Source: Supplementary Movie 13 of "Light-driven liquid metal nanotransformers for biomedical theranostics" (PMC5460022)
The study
The authors make water-dispersible nanocapsules of a gallium-indium liquid metal in a crosslinked phospholipid shell, and test how they and nearby cells or tissues behave under near-infrared laser light.

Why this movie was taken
It belongs to the cell stimulation experiments. ND7/23 cells (mouse neuroblastoma x rat neuron hybrid, described as overexpressing the heat-activated cation channel TRPV1) were incubated with nanocapsules (200 µg/ml liquid metal) for 24 h, then loaded for 1 h with the calcium dye Fluo-8 (green, brighter when calcium rises). An 808 nm continuous laser (133 mW, spot about 50 µm) is switched ON and OFF repeatedly; the paper mentions 0.5 s intervals of irradiation. Single panel, widefield fluorescence, GFP channel, 20x objective, 20 °C. The sample frames show no clock, scale bar, laser mark or ON/OFF label; frame interval, pixel size and laser position in this file are not stated.

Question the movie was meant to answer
Does the Fluo-8 signal of the cells change as the laser is repeatedly switched on and off, and if so where, how fast and how reproducibly?

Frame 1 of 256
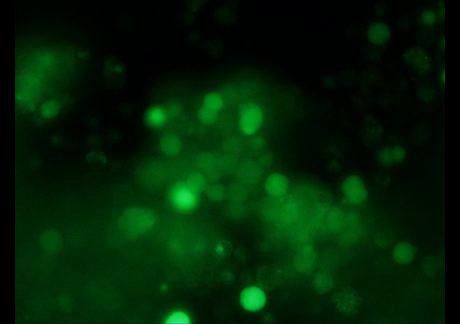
These ND7/23 cells are being set up as heat-gated calcium switches. Each holds cytosolic calcium far below the level outside, normally by pumping it out or into the endoplasmic reticulum, so opening TRPV1 should let calcium rush in down a steep gradient. In other work, TRPV1 opens at roughly 42 °C, well above the 20 °C bath. The liquid metal capsules, unlabelled and not identifiable here, should absorb the near-infrared light and warm the cells touching or containing them. Repeated pulses test whether calcium rises near the laser spot and whether the pumps clear it between pulses. Calcium released from stores or leaking through a heat-damaged membrane could also brighten Fluo-8, while warming alone tends to dim such dyes.

At the start, the cells differ widely in Fluo-8 signal. Most are rounded, some single and others piled into clumps whose out-of-focus layers blur together. A few cells glow strongly and evenly, while many are faint. The bright ones may have high calcium, but they may simply have taken up more dye. A few dim cells are speckled, probably because dye sits in organelles or the cells are unhealthy. One frame cannot show whether the laser is on, so this is a starting reference, not a proven resting state.

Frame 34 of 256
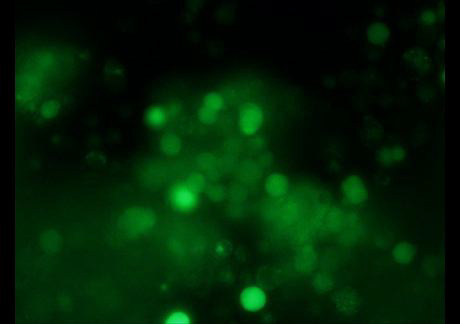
The cells hold their calcium steady over this stretch. No cell or clump shows a Fluo-8 rise that stands out from frame-to-frame flicker, and the bright, faint and speckled cells each keep their own level and shape. The spread in brightness at the start therefore reflects lasting differences between cells, such as dye uptake or a stably raised calcium level, rather than cells caught mid-spike. In a cell at rest, pumps match the slow inward leak of calcium, and that balance would give a flat trace like this one.

The silence does not yet tell us about TRPV1. The laser may still be off, or it may be on but warming too few cells, or too weakly, to open the channels. A very short transient could also fall between the sampled frames. No cell swells, blebs or suddenly loses its dye, so there is no sign of gross membrane damage so far.

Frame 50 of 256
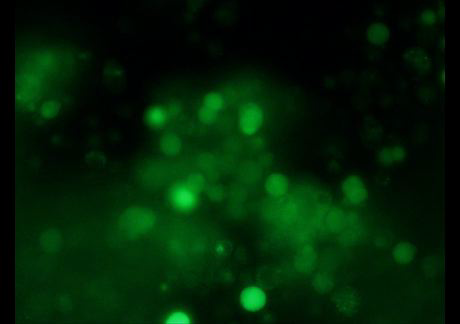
The heating laser has probably just come on, and the cells in the middle of the central clump are its first reporters. Their Fluo-8 signal stays flat to frame 48, then drops by about a tenth in the single exposure at frame 50. The drop is deepest in the centre, shrinks to about 2% roughly two cell diameters out, and is absent in distant cells.

A sudden, centred dip after a long flat baseline fits warming of the dye inside a small spot better than calcium leaving the cells. Pumps lowering calcium would give a tapering fall over several exposures, paced differently in each cell. Warming alone does dim some calcium indicators, reversibly and at once, in other cells (PMC9371657). Bleaching would affect the whole field, and no cell changes shape or place, so gross rupture is unlikely.

No calcium rise is visible yet, so TRPV1's state cannot be read from this exposure. The shallow dip may mean that the laser was on for only part of it.

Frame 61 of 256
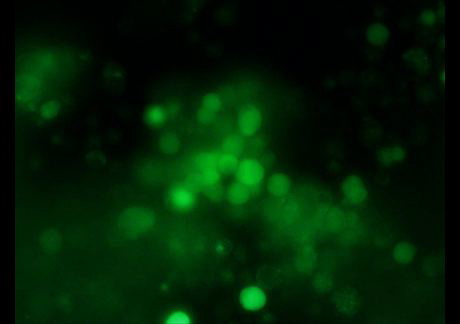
The cells in the middle of the central clump are now taking calcium into their cytosol, the first clear response in this movie. Their Fluo-8 signal roughly doubles from frame 50 to 61 in a compact group about three cell diameters across. The cell just above the central gap and those to its left brighten first, by frame 52. The large right-hand cell follows one exposure later, and the cell below the gap dims before it too climbs. Capsules heated by the laser and opening TRPV1 would explain this confined rise, with the stagger reflecting differences in heating, capsule load or channel number. Store release or membrane leak could contribute.

Every cell outside the group dims at the moment the rise begins, by about 15% next to it and by only a few per cent far away. That smooth gradient is what heat spreading from a small spot and dimming the dye would give. It also completes the dip that began at frame 50, so the laser has probably been on since then. The rising signal in the centre therefore probably understates the calcium gain, because those cells are the warmest.

Small outward shifts of some neighbours may be swelling or heat bending the light.

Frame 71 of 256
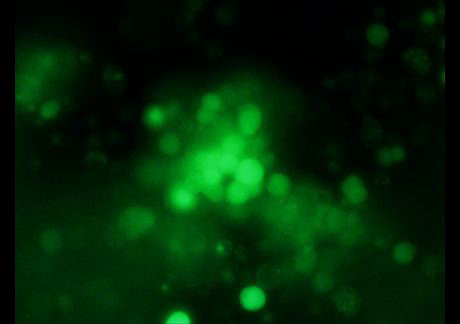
The central cells now carry a strong, sustained calcium load, and the laser has probably just switched off. Their Fluo-8 signal jumps between two successive exposures, at frame 63, and then stays high to frame 71. The whole group steps up together, including the cell beyond the one above the gap, which had been lagging, whereas the earlier climb was staggered.

Such a synchronous step is probably not calcium entry alone. On cooling, the dye would regain brightness at once and unmask calcium that had already entered. Cells bordering the group brighten by about 10–45% in the same step, and several that had dimmed at laser-on return close to their starting level. Distant cells recover by a few per cent. That reversal supports heat dimming, although stray glow from the group adds to its nearest neighbours. A second burst of entry inside the group remains possible.

The brightest cells sit at the ceiling of the display, so their flat top cannot show whether calcium is still rising or beginning to fall. Unclipped members, such as the cell below the gap and those at its lower left, still edge up slightly, which argues against rapid clearance. The cells stay rounded and retain dye, arguing against gross rupture.

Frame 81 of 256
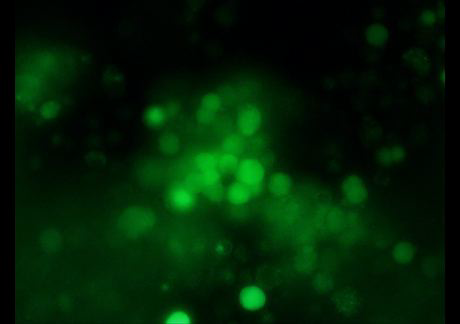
The central cells have probably been heated again, and those below the gap are taking in more calcium while they are warm. The Fluo-8 signal of the whole group drops together at frame 73, between two successive exposures, by about a third at the centre and progressively less outward. Pumps should clear calcium along a tapering curve at a different pace in each cell, so one shared step, graded with distance, fits heat dimming the dye at laser-on better.

Within the dim phase the cells then part ways. The cell below the gap and those at its lower left climb by about 4–10% to frame 81, cell by cell, as in the first warm phase. The cell above the gap and the large right-hand cell stay level. Fresh calcium entry through TRPV1, or store release, is therefore probably still under way at the edge of the heated group. The level cells may have desensitised channels or already be heavily loaded.

Some cells around the gap also shift slightly outward during the phase, which favours heat bending the light or expanding the medium over swelling. Distant cells dim by only a few per cent. The cells keep their dye and rounded shape, so rupture is unlikely.

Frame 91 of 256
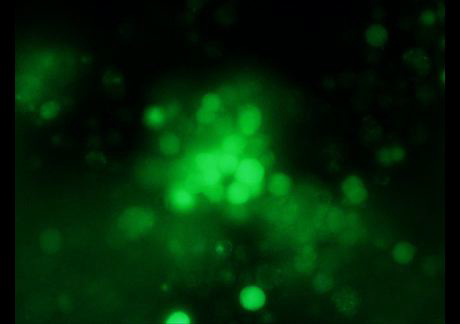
The central cells have probably cooled again and still hold their calcium, while cells bordering them begin to gain some. The group's Fluo-8 signal jumps together at frame 83, reversing the drop at frame 73, and several cells around the gap close slightly inward, as expected if a heat-bent light path relaxes.

Switches near frames 51, 62, 72 and 82 now form a regular alternation of about ten frames, probably the laser cycle. Because the first switch from a long flat baseline brought dimming and the first calcium climb, dim phases are most likely laser-on and bright phases laser-off. Brightness here therefore need not mean stimulation.

After the jump, the pair of cells at the top of the clump, the small cell beside the large right-hand one and the faint cell below the group climb about 9–13% further to frame 91, ending above their previous bright level. Cooling lets the dye recover too, but distant cells level off sooner, so these neighbours are probably gaining calcium, by store release, entry or a signal from the group. The central cells sit at the display ceiling, so clearance there cannot be judged. Distant cells change by only a few per cent.

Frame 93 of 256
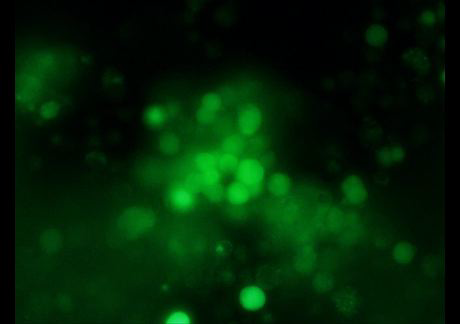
The central cells have probably been heated again, right on the ten-frame rhythm, while keeping much of their calcium load. Their Fluo-8 signal falls together within two frames, and the cells just above the gap dim too, whereas distant cells barely change. This repeats the drop at frames 71–73, so the local response is now reproducible in timing and place.

If each ten-frame phase is one of the paper's 0.5 s intervals, this fall took about 0.1 s. Pumps in a cell body usually need seconds to clear a large calcium load, so heat dimming the dye fits better than calcium leaving. That timing is an assumption, and TRPV1's state cannot be read from the drop.

The gap between the cells looks sharper mainly because the surrounding glow has faded; any outward shift is slight, so this step adds little to the heat-bending idea. The cells stay round and retain dye, with no sign of rupture.

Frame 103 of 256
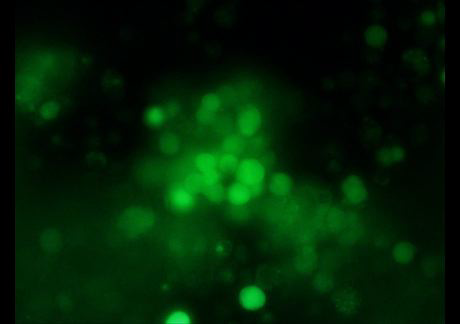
The central cells are probably still warm and still holding most of their calcium, and those below the gap are slowly gaining more. After the drop at frame 93 the upper cells settle a little further and then flatten. The cell just above the gap, and the one beyond it, fade most, by about 6%, while the large right-hand cell loses about 3%. That unevenness may mean pumps are clearing calcium sooner in some cells, but further heat dimming, or a small shift of focus in the layered clump, could do the same.

The cell below the gap, those at its lower left and the faint cell below the group instead climb by a few per cent from about frame 95, echoing the previous warm phase. This is much weaker than the climb before frame 61, so fresh entry through TRPV1 or from stores is either small or confined to cells that were loaded late.

Cells below and to the right of the gap edge slightly outward, as if the heat-bent light path or warmed medium is still settling, so this phase supports that idea more than the step itself did. The brightening expected near frame 102 has not appeared, so my ten-frame cycle is at best approximate. Distant cells stay steady.

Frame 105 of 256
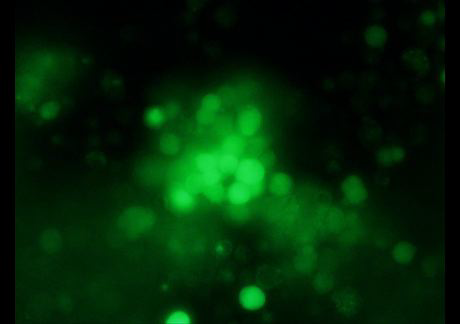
The central cells have probably cooled again, with their calcium load largely intact. Their Fluo-8 signal jumps together within two frames, the third such step after those near frames 62 and 82, so the local response repeats, at intervals of roughly 20 to 22 frames.

The cell just above the gap recovers most strongly, especially along the side facing the gap, which had looked hollowed out. My suggestion that its earlier fade might be pumps clearing calcium now looks unlikely, because such a loss would have to be refilled within two frames. Heat that dims the dye most near the gap's upper edge, perhaps where the laser spot or a capsule cluster lies, explains both changes better. Rapid TRPV1 entry at laser-on remains possible.

The gap narrows mainly because this cell fills back in; its neighbours shift inward only slightly. Bordering cells brighten modestly, partly from stray glow, while distant cells stay steady. The cells again keep their dye and rounded shape, which argues against gross membrane rupture.

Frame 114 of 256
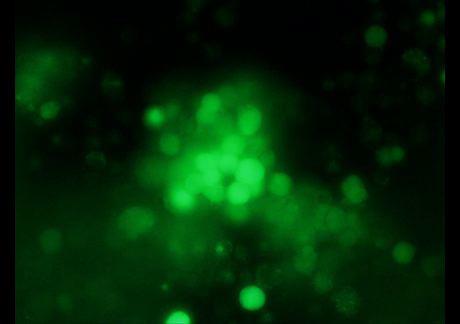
The central cells hold their calcium load through another probable cool phase while the response spreads to cells around them. After the jump at frame 105 the pair at the top of the clump climbs steadily by about 13–15% to frame 114, and the faint cell below the group by about 10%, with smaller gains in the outlying cell at the left. These cells end above their levels in the two earlier bright phases, so they are ratcheting upward rather than only recovering brightness.

The climb continues after distant cells have levelled off, which fits rising calcium better than cooling dye. If the laser is off, direct TRPV1 opening by heat is not the simplest cause. In other cells, calcium is released from stores when a heat pulse ends (PMC9371657), and stimulated cells can also signal to neighbours, so either could act here.

The central cells, including the one above the gap, stay flat, but the brightest of them sit at the display ceiling, which could hide a slow fall or further rise. Frame 114 shows no dimming yet, so the laser has probably not come back on. Distant cells stay steady, and no cell loses its dye or rounded shape.

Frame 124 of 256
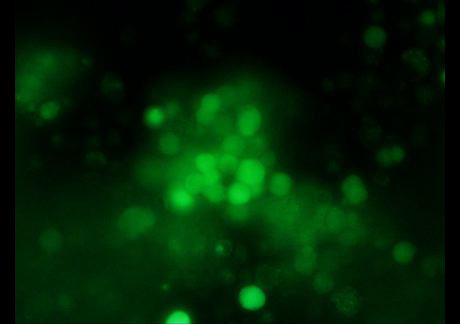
The central cells have probably been heated again, the fourth warm phase, while keeping much of their earlier calcium load. Their Fluo-8 signal drops together between frames 114 and 116, about 22 frames after the previous drop. It then levels off, with no new calcium climb this time even in the cells below the gap, so strong fresh entry through TRPV1 is unlikely.

The cell just above the gap, and the one beyond it, lose the most, and the gap-facing side of the first looks hollowed again. It also keeps fading through the phase, by about 7%, and ends lower than in the two previous warm phases. A hot spot dimming the dye there explains the fast part, because the same cell faded around frame 103 and refilled at the next switch. The slow extra loss could be deeper heating, focus change from heat bending the light, or a small loss of calcium or dye.

Bordering cells, including the pair at the top that had been gaining, dim with the group but stay above their level in the previous warm phase, so their gain has lasted. Distant cells change by a few per cent, so the response stays local. The cells remain round, with no sign of gross rupture.

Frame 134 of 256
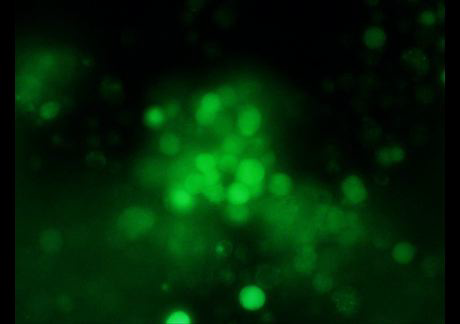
The central cells have probably gone through one full cool-and-reheat cycle, and in its cool part cells around them gain calcium strongly. The group's Fluo-8 signal jumps at frame 126, holds to frame 132, then falls by frame 134, each switch taking about one exposure. Pumps could hardly empty and refill these cells so sharply in step, so reversible heat dimming of the dye still fits best.

Between the switches the pair at the top of the clump climbs by about a fifth, as does the faint cell below the group, with smaller rises in the small cell beside the large right-hand one and in the blurred cells at the lower left. They pass their previous bright-phase levels, so this is recruitment rather than cooling alone. Store release on cooling, a chemical signal from the loaded cells, or entry continuing after the pulse could drive it; direct heating is harder to invoke if the laser is off.

The cell above the gap refills again, but stops slightly short of its earlier bright level, a hint that it is losing calcium or dye or leaving focus. The other central cells show no net clearance, although the display ceiling limits that reading. Distant cells stay steady, and no cell visibly ruptures.

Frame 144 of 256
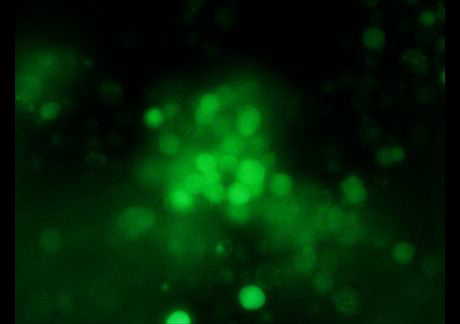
The central cells are probably still being warmed and still hold most of their calcium load. After the fall before frame 134, their Fluo-8 signal stays nearly level, with at most a slight sag to frame 142. The cell just above the gap stays dim and hollow on its gap-facing side, as in the earlier warm phases, which again points to a fixed hot spot.

No strong new calcium climb develops during this phase. TRPV1 may have desensitised, or further entry may be balanced by pumping or hidden by near-saturated dye.

Several cells around the clump edge slightly outward, again fitting a heat-bent light path or expanding medium. At frame 144 the central cells brighten a little together. This may be the first moment of cooling, since earlier jumps imply one near frame 146, but a change this small could be flicker. Distant cells stay steady, and no cell visibly ruptures.

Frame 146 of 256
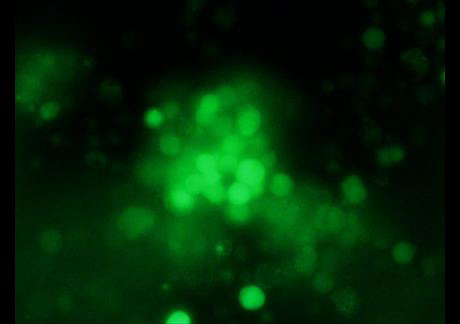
The central cells have probably cooled again with most of their calcium load still in place. Their Fluo-8 signal rises together between frames 144 and 146, so the slight brightening at frame 144 was probably the start of this step rather than flicker. This is the fifth such jump, after those near frames 62, 82, 104 and 125, so the response now repeats about every 21 frames in the same cells.

The cell above the gap brightens again and its gap-facing side fills in, but it regains about 4% less than in the last bright phase while its neighbours return to theirs. It may be slowly losing calcium or dye. A few cells around the clump edge slightly inward. A rise in calcium alone would not move the cells' images, so relaxation of a heat-bent light path or cooling medium, together with dye regaining brightness, explains the shared changes more simply.

Nearby cells brighten in the same step by about 10–25%, partly from stray glow, but distant cells change by only a few per cent, so the effect remains local. No cell visibly ruptures.

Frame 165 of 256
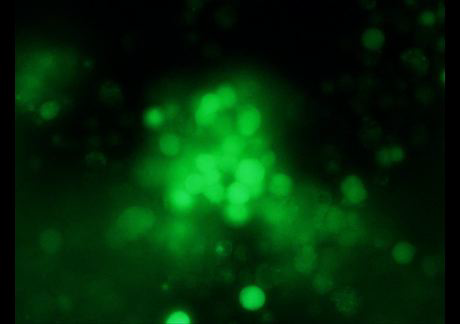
The calcium response is spreading further around the central group, in a long phase when the laser is probably off. Fluo-8 climbs without a break from frame 147 to 165, by about 40% in a second cell joining the pair at the top of the clump, about a third in the blurred cells at the lower left, and about a quarter in the cell just below the group and the hazy one at its lower right. The top pair, already climbing in earlier bright phases, gains a further tenth. Others at similar distances hardly change or sink slightly, so the recruitment is selective.

This slow, staggered climb fits calcium better than dye cooling in one step. In HeLa cells and other lines, local heating can trigger store release that appears on recooling (PMC9371657), which fits its place in a bright phase. A chemical relay is also possible: injured osteoblasts release ATP that raises calcium in neighbours (PMC6205812). Calcium entry that outlasts the pulse cannot be excluded, and this movie cannot separate these.

The central cells stay bright past the drop expected near frame 155, and the gap neither opens nor dims by frame 165. The cell above the gap stays a little below its earlier level. Distant cells stay steady.

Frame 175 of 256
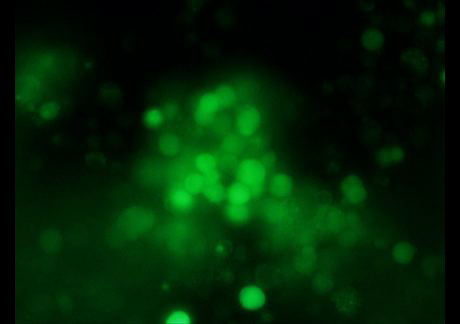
The central cells have probably been reheated while keeping much of their calcium load. Their Fluo-8 signal drops together at frame 167 and then stays nearly level to frame 175, as in earlier warm phases. The cell above the gap fades most, the gap darkens, and the large right-hand cell edges outward, which fits heat dimming the dye and bending the light better than pumps emptying many cells in step.

This drop ends a bright phase of about 20 frames, twice the usual length, so one heating pulse may have been skipped or delayed, and switching was not strictly periodic.

The newly recruited cells at the top of the clump and below the central group dim in the same step and then sink a further 5–8% by frame 175. They nevertheless stay well above their level in the previous warm phase, so the recruitment has lasted through the reheating. The slow sinking could be some calcium clearance, stronger pumping in warm cells, or heat still building up; distant cells sink only by about 1–2%. No fresh climb is visible, so the spread pauses while the laser is probably on. Distant cells otherwise stay steady, and no cell visibly ruptures.

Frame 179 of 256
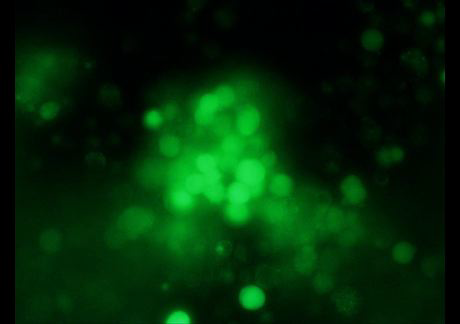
The central cells have probably cooled again with most of their calcium load still inside. Their Fluo-8 signal jumps together between frames 175 and 177, then edges up only slightly to frame 179. The gap narrows as several surrounding cells shift slightly inward. Dye regaining brightness while a heat-bent light path relaxes fits this combination better than calcium entry alone, though a fast TRPV1 burst could still add to it.

The cell above the gap also brightens sharply but stops about 5% below its last bright level, its third successive shortfall. Its neighbours return fully, so this cell is probably losing calcium or dye, or slipping out of focus, while the rest hold theirs.

The dim phase again lasted about ten frames, even though the preceding bright phase was twice its usual length. A fixed-length dim phase is what laser pulses of set duration would give, which supports laser-off for the bright phases. A skipped pulse should have left roughly 30 bright frames, so a delayed pulse now seems likelier than the skip I suggested.

The cells recruited earlier brighten in step, partly from stray glow, with no clear new recruitment. Distant cells stay steady, and no cell visibly ruptures.

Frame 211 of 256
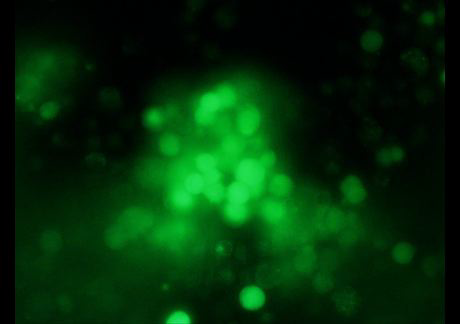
Cells bordering the central group resume raising their calcium as soon as the probable reheating ends, carrying the recruitment further than before. Fluo-8 climbs continuously from frame 177 to 211, fastest at first and then slowing. The hazy cell at the lower right edge, which had already begun to rise before frame 165, becomes a bright, distinct body by about frame 195. The second cell at the top, the small one beside the large right-hand cell and the blurred cells at the lower left gain by roughly a quarter to a third. This graded rise in selected cells fits channel entry or store release better than cooling dye, which would brighten cells in step and then stop. A small focus change may sharpen some outlines.

The central cells stay bright, with no collective drop where one was expected near frame 187, and the gap between them does not change. Recruitment has therefore advanced in bright phases and paused or slipped back in dim ones. If bright phases are laser-off, release from stores after heating or a chemical relay such as ATP is likelier than direct heating; if they were on, late TRPV1 opening would fit. The cell above the gap does not share the gain. Distant cells stay steady.

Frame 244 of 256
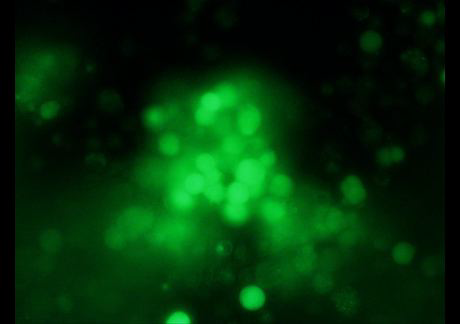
The cells of the clump are holding the calcium they gained, and recruitment at its edges is slowing to a plateau. Between frames 211 and 244 the second cell at the top, the one at the lower right and the one below the group change by no more than about 1%. The small cell beside the large right-hand one and an isolated cell to the upper left of the group still creep up by about 6–7%. A standing signal means that pumping is roughly matched by continued entry, store release or leak, or that clearance is too slow to show. The brightest central cells sit at the display ceiling, which could hide a partial fall.

The collective drops and jumps seen up to frame 177 do not recur, so laser switching has probably stopped with the laser off. The calcium load is then outlasting the stimulus, and heat need no longer be holding TRPV1 open.

The cell above the gap is an exception, fading slowly and steadily by about 4% over this stretch while its neighbours hold. It may be clearing calcium, leaking dye or leaving focus. Distant cells stay steady, and the other loaded cells remain round and bright, which argues against gross rupture but not a small leak.

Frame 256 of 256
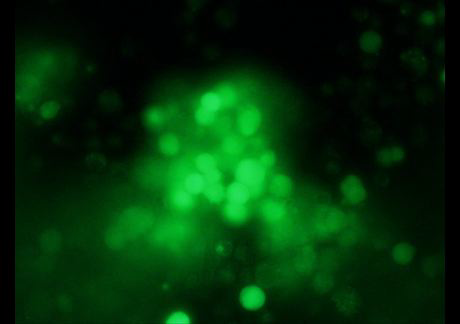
The clump ends the movie still holding its raised calcium, with no recovery towards the starting level. Fluo-8 stays nearly flat in most central cells and in those recruited around them, and one or two at the edges still inch upward. Only the cell above the gap keeps slipping, slowly. Either residual entry, store release or leak is balancing the pumps, or clearance takes longer than this recording, and the display ceiling could hide a partial fall in the brightest cells.

No further collective step appears, so the laser has probably stayed off. Across the movie, then, the repeatable part of the response was the fast, reversible stepping, which I read mainly as heat acting on the dye. The calcium gain itself built up over successive cycles and persisted rather than resetting. TRPV1 opening remains a plausible trigger, but without a channel blocker or a capsule-free comparison here, store release or heat-induced leak could also explain it. Distant cells stay steady, and the loaded cells remain round, though their later survival is unknown.

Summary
ND7/23 cells keep cytosolic calcium low by pumping. Laser-heated capsules should warm nearby cells and open TRPV1, letting calcium in to bind Fluo-8. The central cells were steady to frame 48, dipped sharply at frame 50, then brightened locally and cell by cell to frame 61, most likely as calcium rose, while everything around them dimmed in proportion to its nearness. From frame 63 to 177 the whole group jumped and fell together, usually every ten frames or so, without returning to its starting level. I read these fast steps mainly as heat dimming the dye at laser-on and cooling restoring it, over a standing calcium load.

Cells below the central gap gained more calcium in the second and third warm phases. Selected outer neighbours gained mainly in bright phases, beginning about frames 83–91 and growing through 105–114, 126–132, 147–165 and 177–211. Stepping then ceased, and most loaded cells stayed bright to frame 256. Distant cells changed by only a few per cent. Frame times in seconds are unknown.

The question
Largely yes for the signal, only partly for calcium. Fluo-8 changes reproducibly in the same cells: falls at frames 50–52, 73, 93, 116, 134 and 167 alternate with jumps at 63, 83, 105, 126, 144–146 and 177. Most take one exposure (each is shown twice in the file), so they are faster than the recording resolves. Reheating falls are about 30% near the centre, some 15–20% two to three cell diameters out, and 1–3% far away. Frames 81 and 114 show a dim and a bright phase.

The file has no laser labels, but dim phases are probably ON. The first switch after a long flat baseline was a fall with a calcium climb, and the authors' ND7/23 Movie 11 has the same dip and climb, then one jump to a lasting bright state. That makes six ON phases, of about 10–12 frames each, with one irregularly long OFF gap at frames 146–166. The movie does not show calcium resetting with each pulse, nor prove that TRPV1 caused the gain.

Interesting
Neighbours were recruited selectively and stepwise, climbing in probable OFF phases and pausing or slipping in ON phases. In other cells a heat pulse can be followed by store release on recooling, for example through IP3 receptors in HeLa cells (PMC9371657); an ATP relay from injured cells (PMC6205812) or entry outlasting the pulse could also act. Confidence in the spread is high, in cause low. Thapsigargin, apyrase, calcium-free medium and TRPV1 antagonists, with capsule imaging, would separate these.

TRPV1 may not be needed for every part of the response. In the authors' Movie 12, HeLa cells, which the background does not describe as overexpressing TRPV1, also show a local rise and a jump, but almost only in one or two cells. Confidence is moderate; TRPV1-negative ND7/23 cells would be the cleaner control.

The cell just above the central gap, closest to the centre of heating, refilled less after each pulse from frame 126 and faded slowly to the end, about 17% below its level at frame 114, while most neighbours held. It may have cleared calcium, leaked dye or left focus. Confidence in the loss is high, in cause low; a viability dye, a ratiometric indicator and z-stacks would test it.

Most other central cells showed no recovery, but the brightest sit at the display ceiling, so a partial fall or further rise could be hidden. Raw images, a lower-affinity dye and a longer recording would help.

